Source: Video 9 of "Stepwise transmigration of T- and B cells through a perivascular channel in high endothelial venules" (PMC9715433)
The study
The authors use intravital confocal microscopy of the surgically exposed popliteal lymph node in anaesthetised mice to follow T and B cells at high endothelial venules (HEVs), vessels whose wall has endothelial cells and an outer sheath of fibroblastic reticular cells (FRCs).

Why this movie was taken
To image T cells, FRCs and dendritic cells (DCs) together. DsRed T cells (bright red, appearing magenta) were transferred into a CD11c-YFP mouse, whose CD11c+ DCs are green. Blue is anti-ER-TR7 antibody injected into the footpad, marking FRCs (the on-screen label is cyan). Dim red is TRITC-dextran in the HEV lumen; endothelial cells are unlabelled and seen only in negative contrast. Each frame is a 6 µm-thick maximum intensity projection; stacks were taken every minute. Left: the whole field. Right: empty at first, later an enlargement of the boxed region, with lumen and parenchyma labelled. Numbers beside cells are added labels. The printed clock is in minutes. Scale bar 10 µm.

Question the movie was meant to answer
How do T cells move in relation to the HEV wall, and where are the DCs in relation to them?

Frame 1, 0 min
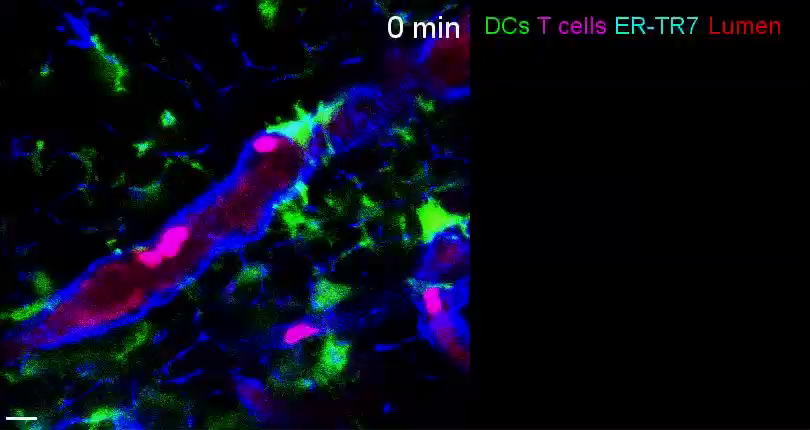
A high endothelial venule (HEV) is the main doorway through which naive lymphocytes leave the blood and enter a lymph node. From other work, T cells roll on L-selectin ligands, stop when CCR7 signalling activates LFA-1, and then cross two layers: the tall endothelial cells and the surrounding FRC sheath with its basement membrane. Beyond it, they crawl along the FRC network and scan DCs for antigen. This experiment asks how T cells negotiate each layer, and whether DCs sit where the cells come out.

At the start, ER-TR7 outlines a nearly continuous FRC sleeve around a dextran-filled lumen, while thinner ER-TR7 strands form a network in the parenchyma. The few labelled T cells are only the transferred fraction of the traffic. Two touching cells lie inside the sleeve midway along the vessel, and another lies against its inner edge farther along; these could be adherent in the lumen or already within the endothelial layer, which a 6 µm projection cannot settle. Another T cell is at a neighbouring vessel, and one lies among DCs along a faint ER-TR7 streak, probably a small vessel, so it need not have reached the parenchyma. Branched DCs are scattered through the tissue, and some press against the outside of the sheath, including close to the T cell farther along. A single frame cannot show whether any cell is crossing.

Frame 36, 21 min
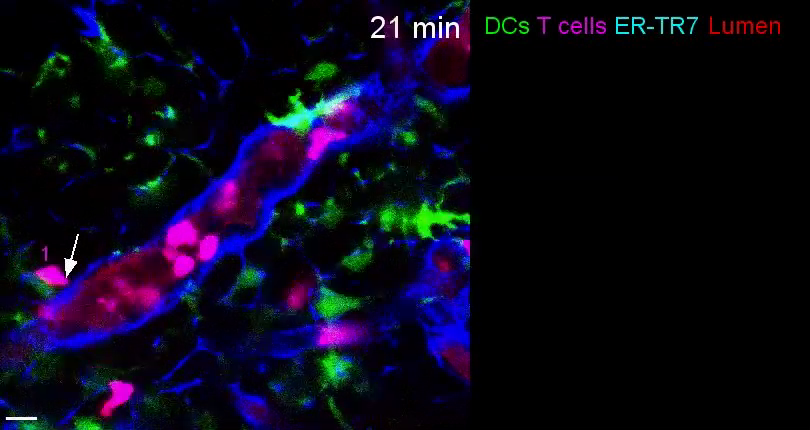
T cells are now entering this HEV faster than they leave it, and one has just crossed the FRC sheath. The few cells seen at the start have become a crowd of a dozen or more by 17-20 min, many lying along the inner side of the ER-TR7 sleeve. This suggests that arrest and residence within the vessel or its wall last longer than the final exit, although unlabelled endothelium leaves their exact layer uncertain. Dextran faded from the middle segment around 13 min and was back by 17 min, perhaps a brief narrowing, flow change or focal shift.

T cell 1 sits just inside the sheath at 20 min, and by 21 min its body is outside, with a tapered end still pointing to the exit site. Sheath passage thus took about a minute. It probably squeezed through a small, possibly pre-existing gap, since the sleeve shows no lasting wide breach. It emerges against a DC, and DC signal was already near this spot at the start, so contact could begin immediately.

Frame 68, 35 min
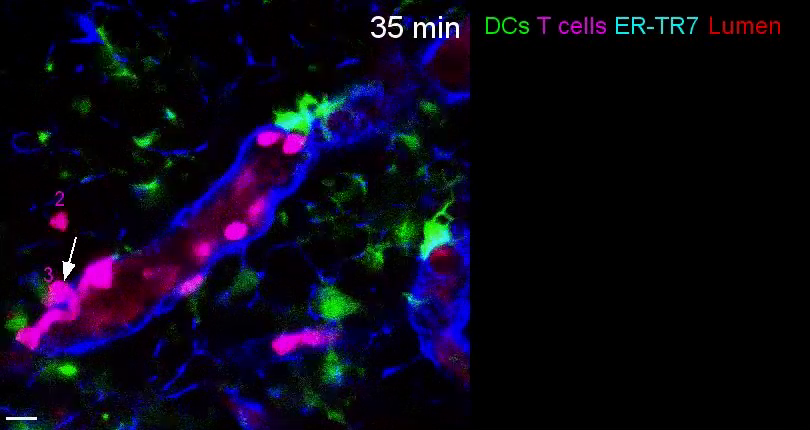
T cells are now leaving through the same spot in the FRC sheath, which makes it look like a shared exit site rather than a chance crossing. T cell 2 is passing at 29 min and T cell 3 at 34-35 min, both where T cell 1 emerged. Elsewhere in view the only candidates are unnumbered T cells at the narrow end: a dim one near the ER-TR7 line at 21-22 min, and one on the line at 32 min that lies beyond it at 33 min, neither a resolved crossing. T cells also gather just inside the shared spot, first as a clump and then as a file along the inner sheath. T cell 3 appears to wrap around a strip of ER-TR7, although overlapping cells could look the same. A persistent gap in the sheath or a local chemokine cue could both explain the repeated use; no stable hole is resolved.

DC signal stays beside the exit, but contact seems brief: T cell 1 had moved well clear by 25 min, and T cell 2 has drifted about 20 µm in six minutes. That fits T cells sampling DCs without recognising antigen, with the DCs perhaps marking or helping maintain the exit.

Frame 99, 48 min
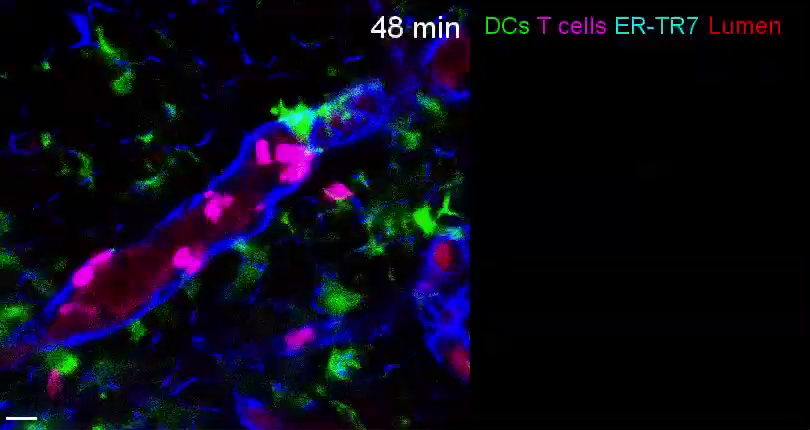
T cells 4 and 5 follow T cell 3 through the same spot in the FRC sheath, making five successive exits there in about 18 minutes. Exit comes in bursts: T cell 4 is emerging at 36 min and T cell 5 at 38 min, while the cells ahead move along the outer face of the sheath toward the same end of the vessel. The file I placed inside the sheath at 35 min dispersed within two minutes, so part of it was probably already outside.

By 44-48 min no cell occupies the exit and ER-TR7 looks nearly continuous there. A small gap that stretches and recoils, with cells following one another or a local cue, would fit. A dimmer T cell meanwhile probably leaves through the opposite wall near the narrow end: T-cell signal is inside at 45 min, meets the ER-TR7 line at 46 min, and lies outside against another DC at 47 min before moving off. An arrival from another depth could look similar, but the favoured spot may not be the only way out. Many T cells remain inside, including one or more just upstream and a cluster beneath the DC capping the sheath farther along. Nearness to a DC therefore does not by itself guarantee immediate exit.

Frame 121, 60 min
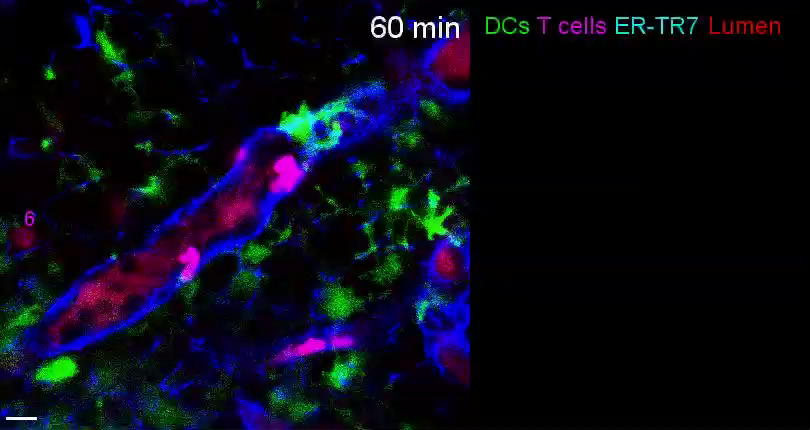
T cell 6 restarts exit after a lull of roughly 15 minutes, crossing the FRC sheath at what appears to be the same site as the first five. It is probably the cell that waited against the inner sheath about 7 µm away until 53 min. It reaches the sheath at 54 min, straddles the ER-TR7 line at 55 min and is free by 57 min, and the sheath again shows no lasting gap. An exit that stays usable while empty argues against cells simply following one another, and favours a lasting weak point or local cue.

T cell 6 leaves the sheath for the parenchyma, covering about 20 µm in five minutes and dimming as it probably nears the edge of the imaged slab. It passes DC signal beside the exit without stopping.

Far fewer T cells remain inside the sheath by 60 min, and one numbered exit cannot account for that. An unnumbered T cell slides to the narrow end, overlies the ER-TR7 line at 50 min and lies beyond it at 51 min, a possible second route out; others probably moved within the vessel or out of focus. The DC capping the sheath farther along spreads along it, overlapping a T cell at 57 min, but no crossing is resolved there.

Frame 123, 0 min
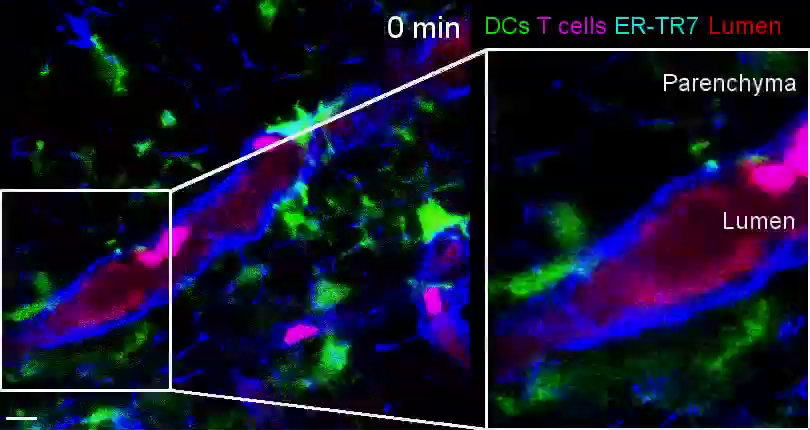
The clock has returned to 0 min, so this is the same sequence replayed with an enlargement, not a new wave of T cells. The fall to a few cells between 60 and 0 min is not emptying of the HEV.

The enlargement shows the vessel wall before the first numbered exit. The FRC sheath is nearly continuous around the dextran, with no open hole along the stretch where the exits later occur. Any weak point is therefore either too small to resolve or opens when a T cell pushes through. ER-TR7 does look thinner beside the T cells, where weak DC signal overlaps it, but one projection cannot make that a gap. These T cells lie against the inner side of the sheath, and the dark space between dextran and ER-TR7 is probably endothelium.

Small DC profiles already lie just outside this wall, and a larger DC touches the sheath farther along. DC contact thus precedes the exits and was not recruited by them, though this does not show that DCs guide T cells out.

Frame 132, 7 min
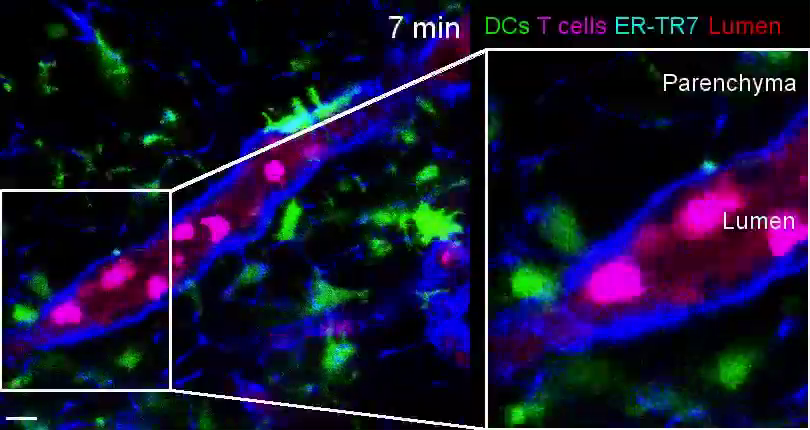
T cells are loading into this stretch of the HEV, and none crosses the FRC sheath. The vessel in view goes from about three T cells at 0 min to six or seven by 7 min. The jump at the end may be partly a change in depth, because many DC profiles change together then.

The T cells change position and shape within minutes: one stretches along the inner wall at 5 min, whereas those at 7 min are mostly compact, with dextran around them. That suggests they are still on the luminal surface, probably crawling or freshly arrested, although projection could place wall cells over the lumen. Minute sampling cannot separate crawling from replacement by newcomers.

ER-TR7 stays nearly continuous, including where I noted thinning at 0 min, so that was not a lasting gap. A small DC-associated spot holds its place on the sheath throughout, while the DC near the narrow end changes shape and separates into two profiles. T cells lie opposite both without exiting, so DC proximity alone does not trigger passage.

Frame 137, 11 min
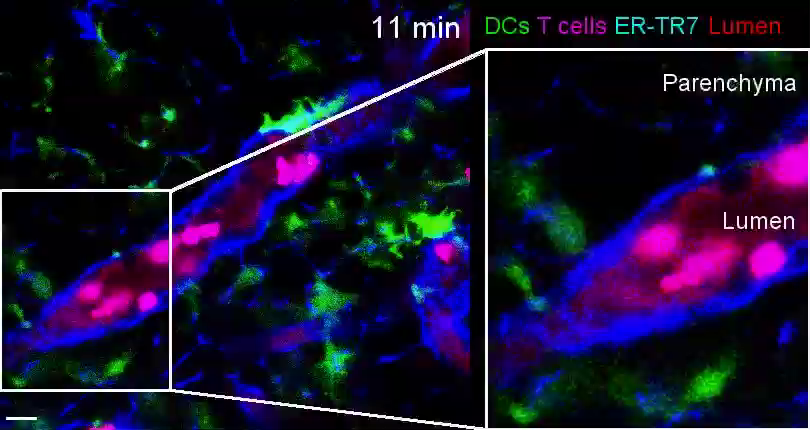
T cells are moving about and pausing inside the HEV, and none crosses the FRC sheath. The T cell near the narrow end stretches along the vessel at 8 min and has shifted toward the wider part by 9 min, a shape change that suggests active crawling, although touching neighbours could mimic it. By 10 min only small or dim profiles remain there, and at 11 min an elongated cell lies in mid-vessel. Whether it is the same cell cannot be told at one-minute sampling, because cells may detach, arrive or change depth.

Another T cell behaves differently: it stays beside the opposite inner wall throughout, rounding up and shifting only about 5 µm. It is probably firmly adherent or already held within the endothelium, which the dark space between dextran and ER-TR7 there would allow.

ER-TR7 remains nearly continuous. The DC-associated spot holds its place on the sheath, while the DC near the narrow end shrinks and changes shape. Residence in the vessel or its wall is thus still the slow phase before sheath exit.

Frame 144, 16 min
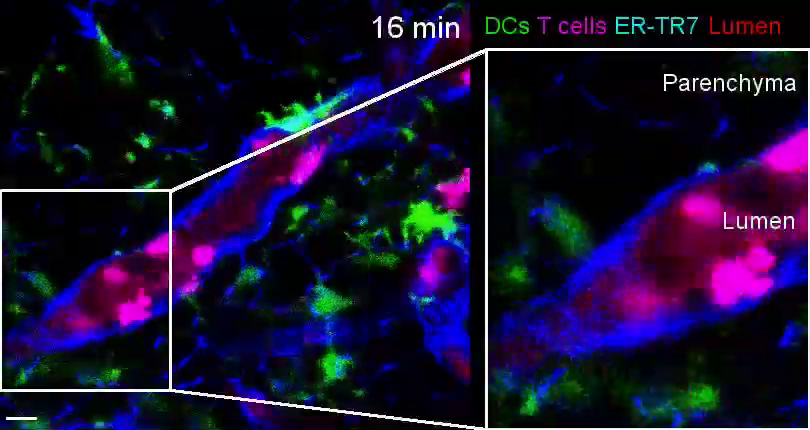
T cells are gathering against one inner wall of the HEV, still without crossing the FRC sheath here. The T cell held beside this wall at 11 min appears to stay within a few micrometres of it, changing from round to irregular, while others pile up next to it to form a lobed clump by 15-16 min. Either shared adhesive endothelium or a pocket in the wall could hold them. The mid-vessel T cells dim at 12 min, so some of the turnover is probably cells moving in depth or detaching.

At 14 min an oval, strongly CD11c-YFP-positive cell about 9 µm long appears inside the vessel, and it is gone by 15 min. Its compact form and short stay suggest a blood-borne CD11c+ cell, perhaps a DC precursor, that paused briefly, rather than a resident DC reaching inward.

A T cell outside the sheath near DCs at 14 min probably came from deeper parenchyma, where one was visible earlier; no exit preceded it in view.

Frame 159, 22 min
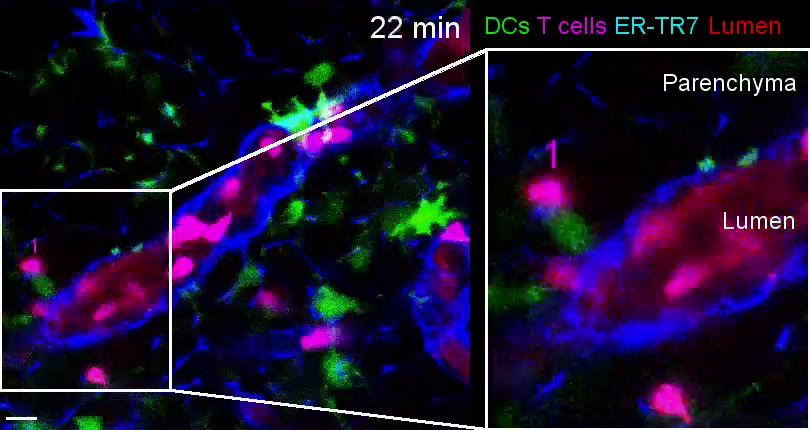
T cell 1 crosses the FRC sheath, and the enlargement refines my earlier reading: at 20 min it is already lodged in the ER-TR7 line rather than just inside it. Its bright signal hides any ER-TR7 beneath it, so the opening itself is not seen, but ER-TR7 is continuous there at 19 min and again at 21 min; any gap is therefore small or closes within a minute. The cell then tapers toward the exit, as expected if its rear is pulled through last, and rounds up by 22 min. It moves about 8 µm per minute, so the sheath barely slows it.

No T cell occupied this site at 18-19 min, so long waiting exactly there is not required. The clump on the opposite wall loosens and slides toward the narrow end, about 17 µm between 17 and 20 min. A dimmer T cell, perhaps one of them, lies on the ER-TR7 line there at 21 min and just beyond it, near a small DC, at 22 min; it may be leaving by a second route, but its depth is unclear.

The DC beside the exit was in place before the crossing; T cell 1 touches it at 21 min and moves to its far end by 22 min. The T cell below the vessel arrived through the parenchyma.

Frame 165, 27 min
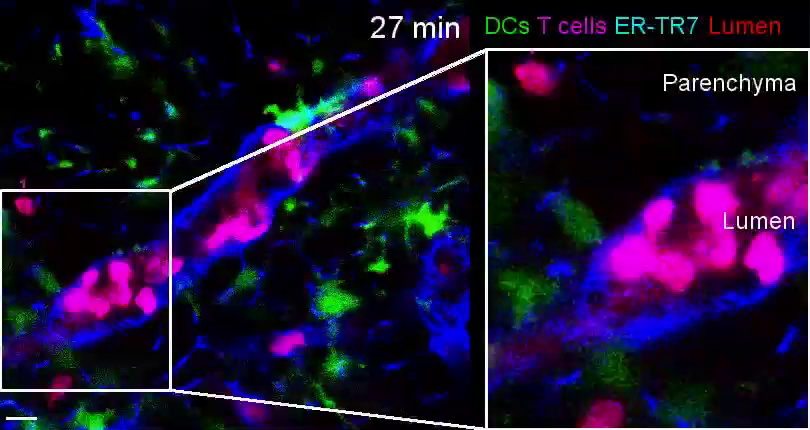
The HEV takes up another wave of T cells while T cell 1 moves off into the parenchyma, and no further cell crosses the FRC sheath. The one or two clear T cells in this stretch at 22-23 min become about seven by 27 min, arranged around the remaining dextran. That fits arrest along the endothelium, with some cells probably already within it. A small depth shift may add to the rise, since a DC also comes into view below the vessel.

One T cell holds its place against the inner sheath from 24 min, about 6 µm from the exit toward the wider part of the vessel, and others gather nearer the narrow end by 26-27 min, one of them just inside the exit. Cells are therefore in position before T cell 2 leaves, while ER-TR7 remains nearly continuous wherever it is not hidden by T cells.

T cell 1 stays against the DC until 23 min, elongates and is clear of it by 24 min, then travels about 20 µm from its 22 min position by 27 min. The DC stays put, so contact lasts only 2-3 minutes, consistent with scanning without recognition. The dim cell at the narrow end is gone by 23 min, leaving its exit unconfirmed.

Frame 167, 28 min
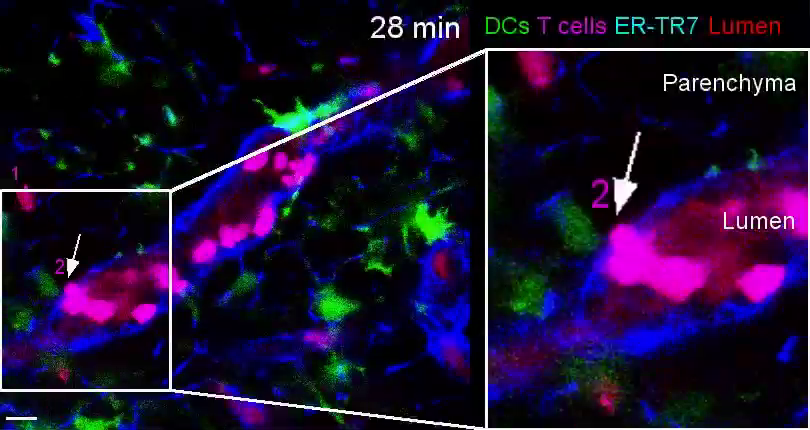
T cell 2 starts to cross the FRC sheath at the site T cell 1 used. At 28 min a lobe about 5 µm wide pushes into the ER-TR7 line while the bulk of the cell stays inside. ER-TR7 continues on both sides, but the bright lobe hides whatever lies beneath it, so a gap cannot be read there. A narrow front leading the body fits an actin-driven protrusion opening or widening a small gap before the nucleus is pulled through. The T cell that had waited since 24 min about 6 µm away is gone, so it may have crawled along the inner wall to supply the lobe; a neighbour closer to the exit at 26-27 min could equally have done so.

The nearby DC lies a few micrometres beyond the lobe, without clear contact, so the front enters the sheath before any visible touch.

Elsewhere, the seven or so T cells fall to about three as dextran refills their space, with no other exit seen. Some were thus probably only loosely attached in the lumen rather than in the wall, as I had suggested, unless they changed depth.

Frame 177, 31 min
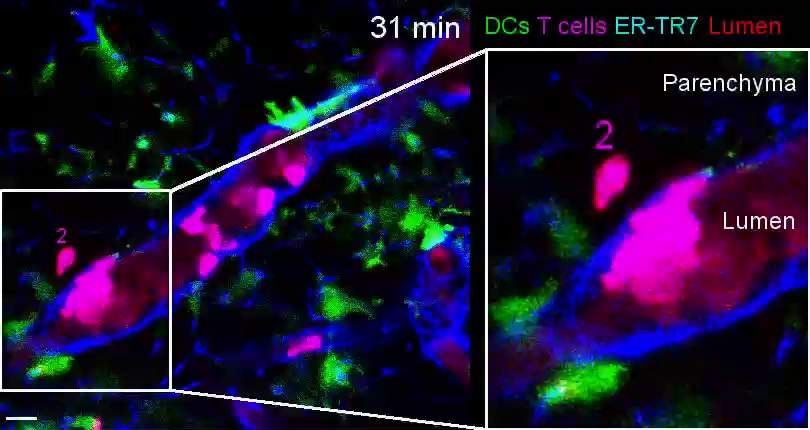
T cell 2 completes its passage through the FRC sheath in one to three minutes. By 29 min most of it is outside with its inner end still in the ER-TR7 line, and by 31 min it is free, about 8 µm farther out and tapering back toward the exit. That shape suggests a rear pulled through last. ER-TR7 again looks continuous behind it, as after T cell 1, supporting a small opening that stretches and recoils. The cell clump left inside at 29 min shows that I probably counted a neighbour in the "bulk" of T cell 2 at 28 min.

T cell 2 comes up against or very near the neighbouring DC at 29 min and is clear by 31 min, so any contact is brief and follows sheath entry.

Inside, T cells form a clump about 25 µm long against the exit-side wall by 31 min, probably several cells, while the opposite wall clears. They may be drawn to the exit or simply share adhesive endothelium; a depth shift, suggested by the changed DC profiles, could contribute.

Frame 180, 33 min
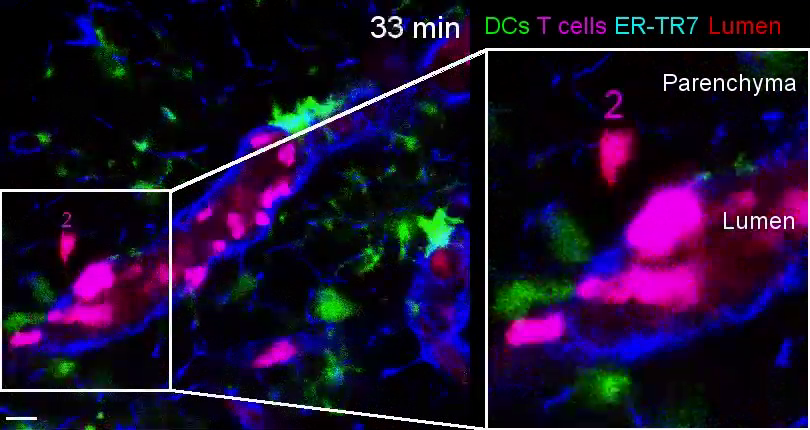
T cells held in a clump on the exit-side wall sort into separate groups, but none crosses the FRC sheath where T cells 1 and 2 left. By 32 min the clump has split, confirming that it held several cells. One rounded mass about 12 µm across, probably two overlapping cells, stays against the inner sheath, centred roughly 10 µm from the exit toward the wider part of the vessel. Its strong signal hides the ER-TR7 beside it, so thinning there cannot be judged. At the exit itself ER-TR7 is visible at 32-33 min, with no open hole left by the two earlier crossings.

The other cells stretch by 33 min into a file about 20 µm long pointing toward the narrow end. Ahead of it, a T cell lies over the ER-TR7 line at 32 min and is about 10 µm farther along, beside a DC, at 33 min. It is then beyond the ER-TR7 that closes off this end and away from the main dextran column, so it may be leaving by a second route, although it could also be crawling within the vessel's narrow continuation.

T cell 2 moves only about 4-5 µm in two minutes, still tapering toward the HEV, without visible DC contact. Slow movement here therefore need not mean scanning a DC.

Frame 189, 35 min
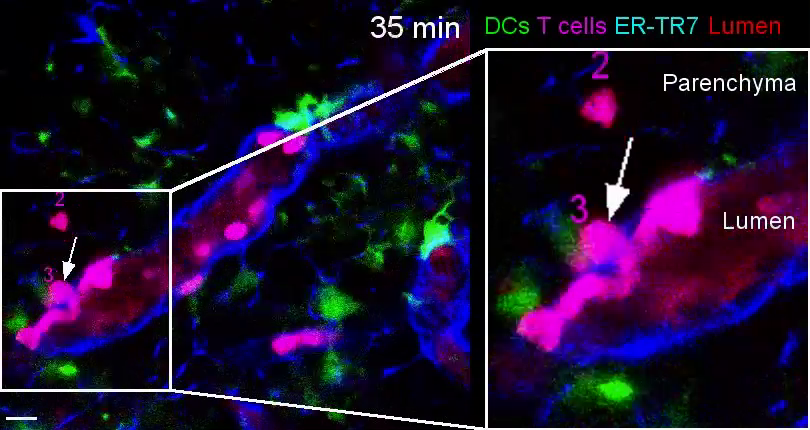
T cell 3 is crossing the FRC sheath beside the DC, and here the sheath probably bends around it or splits it. At 34 min a lobe about 7 µm wide lies outside a patch of ER-TR7. By 35 min the lobe is larger, and T-cell signal curves around one end of that strip toward cells inside. This fits a cell squeezing past an FRC edge as its contents move outward, but an overlapping neighbour could supply the inner part.

The rounded mass stays inside, more than 10 µm from the lobe. T cell 3 instead emerges where ER-TR7 was clear at 33 min, so a continuous-looking sheath can let a cell through within a minute. The shared exit may be a short permissive stretch of sheath, perhaps with several gaps, rather than one pore.

T cell 3 abuts the DC at 34 min and overlaps it by 35 min, so contact can begin during passage. T cell 2 meanwhile moves about 8 µm farther away.

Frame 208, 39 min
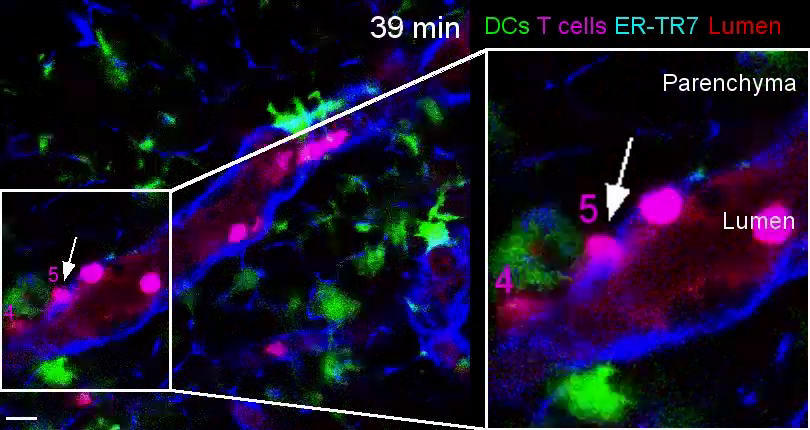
T cells 4 and 5 follow T cell 3 through the FRC sheath as a rapid train, each taking over the exit as its predecessor moves along the outer face. At 36 min T cell 4 fills the lobe's former position, with signal still inside the ER-TR7 strip. The inner part I assigned to T cell 3 at 35 min was therefore probably, at least partly, T cell 4 entering behind it. By 38 min T cell 4 is free and about 8 µm along the sheath, and T cell 5 bulges at the exit. T cell 5 barely advances by 39 min, with ER-TR7 overlapping its inner side.

Such close succession suggests that an opened path is reused before it recoils. The neighbouring rounded T cell mass stays inside, shrinking to about 8 µm; one overlapping cell may have left or changed depth. Waiting nearby thus does not guarantee exit.

T cell 4 overlaps DC signal at 37 min, then passes between DC and sheath without stopping. The DC's ring-like profile at 39 min may reflect reshaping or a focal shift.

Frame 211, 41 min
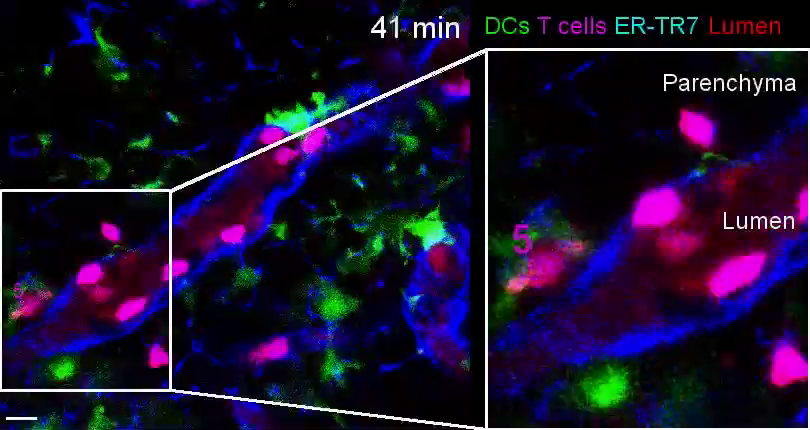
T cell 5 clears the FRC sheath, and its passage has a slow and a fast phase. It shifts only about 2 µm by 40 min, when most of the cell is outside but its inner end still touches the ER-TR7 line, then moves about 10 µm by 41 min. That fits a cell held while a bulky part, probably the nucleus, squeezes through, followed by release. ER-TR7 forms a continuous band behind it, again supporting recoil after this train of exits.

T cell 5 overlaps the adjacent DC at 40-41 min, so contact accompanies release, though the projection cannot prove touching. T cell 4 is no longer visible.

The rounded T cell beside the exit still does not cross, and a dimmer T cell appears under it at 40 min, toward the lumen. Two T cells appear outside opposite walls at 41 min. Faint signal near both at 40 min suggests they came from another depth, so neither counts as a new exit.

